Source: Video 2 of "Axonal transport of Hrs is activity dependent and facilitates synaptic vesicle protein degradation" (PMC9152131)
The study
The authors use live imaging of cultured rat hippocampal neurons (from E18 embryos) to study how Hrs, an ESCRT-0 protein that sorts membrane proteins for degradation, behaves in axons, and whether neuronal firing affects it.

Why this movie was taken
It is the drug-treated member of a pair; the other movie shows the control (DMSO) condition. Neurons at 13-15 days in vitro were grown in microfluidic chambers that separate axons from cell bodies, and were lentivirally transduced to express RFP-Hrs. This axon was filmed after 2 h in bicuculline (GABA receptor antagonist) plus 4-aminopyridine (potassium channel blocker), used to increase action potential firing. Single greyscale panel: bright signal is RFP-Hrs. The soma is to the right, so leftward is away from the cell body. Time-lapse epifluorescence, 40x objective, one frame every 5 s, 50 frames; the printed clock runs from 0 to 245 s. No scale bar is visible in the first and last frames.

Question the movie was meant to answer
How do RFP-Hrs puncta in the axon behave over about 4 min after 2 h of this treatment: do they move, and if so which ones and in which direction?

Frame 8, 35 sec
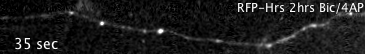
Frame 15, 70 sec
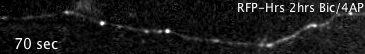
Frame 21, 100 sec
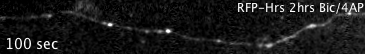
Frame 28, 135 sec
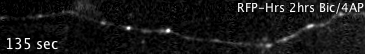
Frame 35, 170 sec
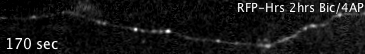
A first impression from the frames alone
The departing retrograde carrier leaves an unequal share of its Hrs behind at the stall site. Seen: the punctum stretches along the axon at 95-100 s. By 105-110 s a compact bright carrier is moving somaward while a dimmer spot remains where it had stalled, and the earlier notes record a signal drop of about a quarter in the same step. The same motif occurred when the bright neighbour left its site at 50-60 s. Known: Hrs concentrates cargo in endosomal microdomains, and endosomes can undergo fission under motor pull. Inference: leaving a stall may involve unequal fission, so that one part goes toward degradation and the other is kept locally. Two clustered endosomes that simply part would look the same. A faint outward spot arriving at the same time could also add to the remnant.

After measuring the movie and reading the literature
Split at Hrs stall is largely a crossing
In this one event, the dim spot left when a bright Hrs-labelled endosome moves off is best explained by a faint spot passing the other way plus a spot that was already there, and any Hrs actually left behind by the carrier is unproven.

What cannot be tested comes first. The movie has one colour, five-second frames and clipped bright puncta, so it cannot tell one endosome splitting from two close endosomes parting. No other Hrs movie opened shows a second crossing at a stall exit.

Hrs marks endosomes that sort proteins for degradation. The first reader saw a bright Hrs carrier leave its stall with a dimmer spot staying behind, and suggested unequal fission. The sight is real: the carrier moves off from x=102 between frames 18 and 22, and a spot remains at x=104. Drift and repeated frames are excluded.

The kymograph shows what the still frames hid. A faint Hrs spot moves outward from x=122 to 114 and meets the departing carrier. At frames 22-23 a three-spot fit places it at x=106.3, with signal 917 and 960 against 927 before. From frame 30 the remnant has separated into a fixed spot and one that moves on outward to x=92, with signal 930-990. I infer a crossing, at about 85%, in this one event. Against it, the three-spot model is statistically preferred at only one of frames 21-28, and the faint spot must speed up on its way in.

The fixed half has a history too. A dim spot of 320-500 lay there before the carrier arrived; later it is about 1120-1240. That gain might be Hrs shed by the carrier. But the fit at frame 20, just before departure, already gives 1154 for the fixed spot and 3019 for the carrier, against 2860 afterwards. The gain may therefore belong to the stall, or to a second endosome that arrived with the carrier. Saturation, three clean early frames and the two- to three-fold wandering of other dim spots add doubt. I put shedding at departure at about 40%, and fission at about 15%.

Counts do not favour a general rule. Remnants follow 2 of 2 exits considered here and 1 of 6 measured in other movies, the one being a control axon. In all three there are signs of a second spot beforehand: a pre-arrival spot, a punctum too wide from frame 1, or a shoulder.

The source paper plots this event in the Fig 2C kymograph without comment. Motor tension aiding scission is known in other cells. The outcome is mainly a correction: much of the apparent split is a crossing, and no shedding mechanism is shown.

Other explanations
1. Fission of one endosome under motor pull, unequal. For: a possible fixed-spot gain. Against: elongation at f20-21 is reproduced by overlapping spots; no membrane marker, 5 s frames; 5 of 6 exits in other movies leave nothing. About 15%.
2. Nothing left by the carrier: old fixed spot (498) plus faint spot (927) = 1425 against 1696 +/- 105 early or 1587-2026 at f22-24 in two-spot fits. For: the f20 fit. Against: late fixed spot of about 1150. About 35%.
3. A second, dimmer endosome travelled in with the carrier, or gathered at the site during the stall, and was left when they parted. For: the fixed spot seems brighter already at f9-16 (392-1155) and f20. Against: carrier flux on arrival (3597) is not clearly above later two-component values. About 45%.
4. Hrs exchange during contact between faint spot and carrier. No evidence; faint spot flux is unchanged. About 5%.
5. Splice, drift or display artefact: rejected.

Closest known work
Nearest: PMC9152131 (source; opened in passages, figures viewed). Same movie and kymograph; what it lacks is the decomposition of the remnant and any comment on it.
PMC11871287 (opened in passages): same neurons and drug, CHMP2b co-transport with Hrs, oscillation like a tug-of-war; nothing on splitting in the passages returned.
PMC4021352 (opened in passages): motor tension aids scission of endosomes; mammalian cells, and its data are ER-to-Golgi carriers.
PMC3091875 (opened in passages): tubule fission precedes endosome movement and degradation; non-axonal, not dependent on microtubules for fission.
PMC9845747 (opened in passages): review of motor-driven endosome motility, fusion and fission.
PMC6385319 (opened in passages): Rab5 endosome motility in hippocampal axons; no splitting found in passages.
PMC9359993, PMC5811214 (abstracts only): kiss-and-run of Rab5 vesicles; retrograde multivesicular bodies.
Left as new: only the resolved crossing and the fixed spot in this single event.

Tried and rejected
Missing tests, stated first: no membrane or second marker, no faster or raw unsaturated images, no repeat of a crossing at a stall exit in an Hrs movie; so fission against parting cannot be tested here.
Fits: two-component fits of the stalled punctum scatter (171-1155); a free-width f3 fit gave the fixed spot 1166 at sigma 2.4, against 485 at fixed width, which goes against a dim pre-arrival spot. Injection in late frames with a synthetic stalled carrier recovered 1315 on average (range 848-1746), so overlap fits are noisy and biased slightly high.
Three-spot fits at f24-28 are not supported by BIC and trade flux between spots. The dim-spot control at x=129 was spoiled by the carrier passing. A check stopped with an error after f21 and was rerun as a check.
Rejected: bleaching as the cause of the carrier drop (neighbour flat, though axon signal overall falls from 24.6 to 13.7); the second event as independent support for fission; use of V4 as a drug comparison, since its printed label reads 'EGFP-Rab5 control'.
An earlier version of this report put net shedding at departure at 65%; the f20 fit lowered that.

